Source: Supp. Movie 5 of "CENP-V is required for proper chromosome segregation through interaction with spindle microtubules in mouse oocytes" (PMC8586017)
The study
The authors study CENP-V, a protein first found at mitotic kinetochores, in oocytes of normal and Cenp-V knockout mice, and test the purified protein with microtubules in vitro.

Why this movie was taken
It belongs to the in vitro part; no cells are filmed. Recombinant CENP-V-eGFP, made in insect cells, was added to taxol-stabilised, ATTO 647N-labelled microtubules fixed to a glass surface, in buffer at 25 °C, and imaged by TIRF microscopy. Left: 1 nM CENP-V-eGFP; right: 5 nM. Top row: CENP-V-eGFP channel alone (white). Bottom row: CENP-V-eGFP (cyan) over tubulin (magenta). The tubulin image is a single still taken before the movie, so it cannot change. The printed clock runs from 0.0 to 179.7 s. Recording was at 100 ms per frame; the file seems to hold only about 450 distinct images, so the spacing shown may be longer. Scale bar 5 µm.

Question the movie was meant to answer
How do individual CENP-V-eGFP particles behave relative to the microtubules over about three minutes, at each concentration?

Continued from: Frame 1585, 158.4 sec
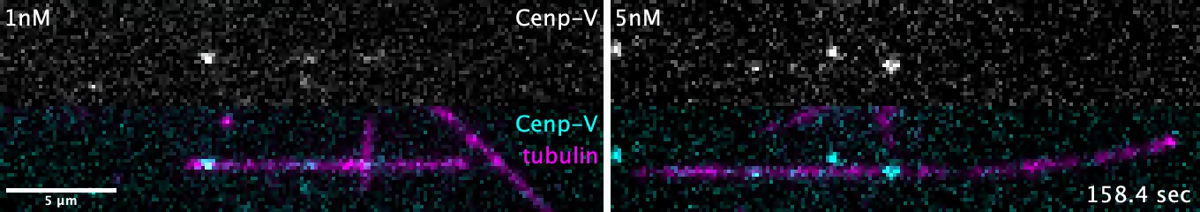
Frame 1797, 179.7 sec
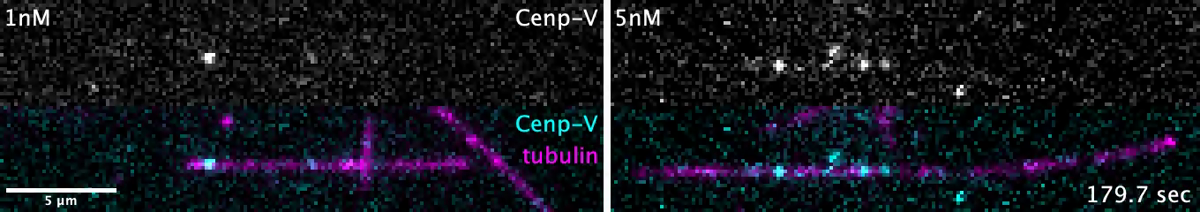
CENP-V keeps diffusing, and a spot that looked single comes apart again. At 5 nM, the bright mid-lattice particle splits from 158.7 s: the brighter part makes excursions of up to about 1.6 µm inward, returns near 162 and 169 s, and ends nearly 1 µm away, while the dimmer part barely moves. The dimmer part is probably the neighbour that had merged with it earlier. At 165.9 s a bright particle appears abruptly on the left half, about 1 µm from the stationary one, where no comparable spot existed 0.3 s before. It probably bound from solution. It goes about 1 µm inward by 174 s, then returns to meet the stationary one. The outer lattice stays bare. A spot off the lattice, seen only at the end, is probably on glass.

At 1 nM, the outer particle moves about 0.3 µm outward and back. A faint inner particle runs about 2.6 µm to the crossing from 164 to 172 s, then goes about 1.7 µm back.

Over three minutes, CENP-V mostly diffuses without bias at both concentrations, with pauses and transient encounters. The 5 nM chamber shows more particles, but two fields cannot establish concentration-dependent mobility. Such weak lattice contacts could let CENP-V search spindle microtubules while attached, though that is a guess.

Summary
Purified CENP-V-eGFP binds taxol-stabilised microtubules fixed to glass and moves along them while attached, as expected if weak contacts with tubulin break and re-form. Particles are already bound at 0.0 s and moving by 3.6 s. They pause, run and reverse. At 5 nM, the brightest signal reaches the microtubule tip by 8.1 s, turns back by 11.1 s and returns repeatedly; another particle visits the opposite end and leaves by 15.3 s. Particles also meet and separate, as in the 5 nM tip group between 29 and 69 s and the 1 nM pair between 26 and 33 s, and dim ones probably pass bright ones. The three particles near the tip drop out at about 69, 71.7 and 77.7 s, by detachment or bleaching, and that outer lattice is bare at the end. New arrivals are seen too: one bright particle stays after 165.9 s, another lasts under a second at 130.2 s. At 1 nM, one outer particle probably persists throughout, ending about 2.5 µm from its start. Resolvable spots fall from about nine to five at 5 nM but stay near four at 1 nM.

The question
At both concentrations, individual CENP-V particles stay bound for many seconds, sometimes minutes, and mostly diffuse along the lattice in both directions, interspersed with pauses. The movie answers this clearly in qualitative terms: opposing movements at 8.1 s, reversals at 11.1 and 15.3 s, and continued wandering at 54.0 and 75.9 s show it, while stationary off-lattice spots exclude stage drift. The comparison of concentrations is only partly answered. The 5 nM field has more particles and more encounters, but one field each cannot show whether concentration alters mobility or residence. Firm diffusion coefficients need many tracks, and overlap, bleaching and the still tubulin image limit identification.

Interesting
1. CENP-V spots repeatedly merge and part (5 nM tip, 37–66 s; mid-lattice, 36–54 and 146–179 s), and a dim particle twice emerges on the far side of a bright one. This could be chance crowding with passage on other protofilaments, or weak self-association with exchange. I am confident of the splitting, fairly confident of passage. Two-colour CENP-V, photobleaching step counts and comparison with simulated independent diffusers would test it.

2. CENP-V visits both 5 nM microtubule ends without lasting capture, so ends may act mainly as reflecting boundaries. Yet at 1 nM no particle enters the nearly 4 µm of lattice more than about 1 µm past the crossing in three minutes. The crossing filament or the particle anchored beside it may be a barrier, or this may be chance or a separate microtubule. Polarity-marked microtubules and many crossings would test this; dynamic microtubules might behave differently.

3. Dim particles mostly move faster: rough single-track diffusion coefficients are about 0.1–0.2 µm²/s for most dim particles (0.04 for one) and 0.01–0.07 µm²/s for bright ones. Larger oligomers with more tubulin contacts would explain this, but glass contact could also slow particles, and the tracks are few. Tracking diffusion against brightness and salt, with tubulin tails removed by subtilisin, would test it.

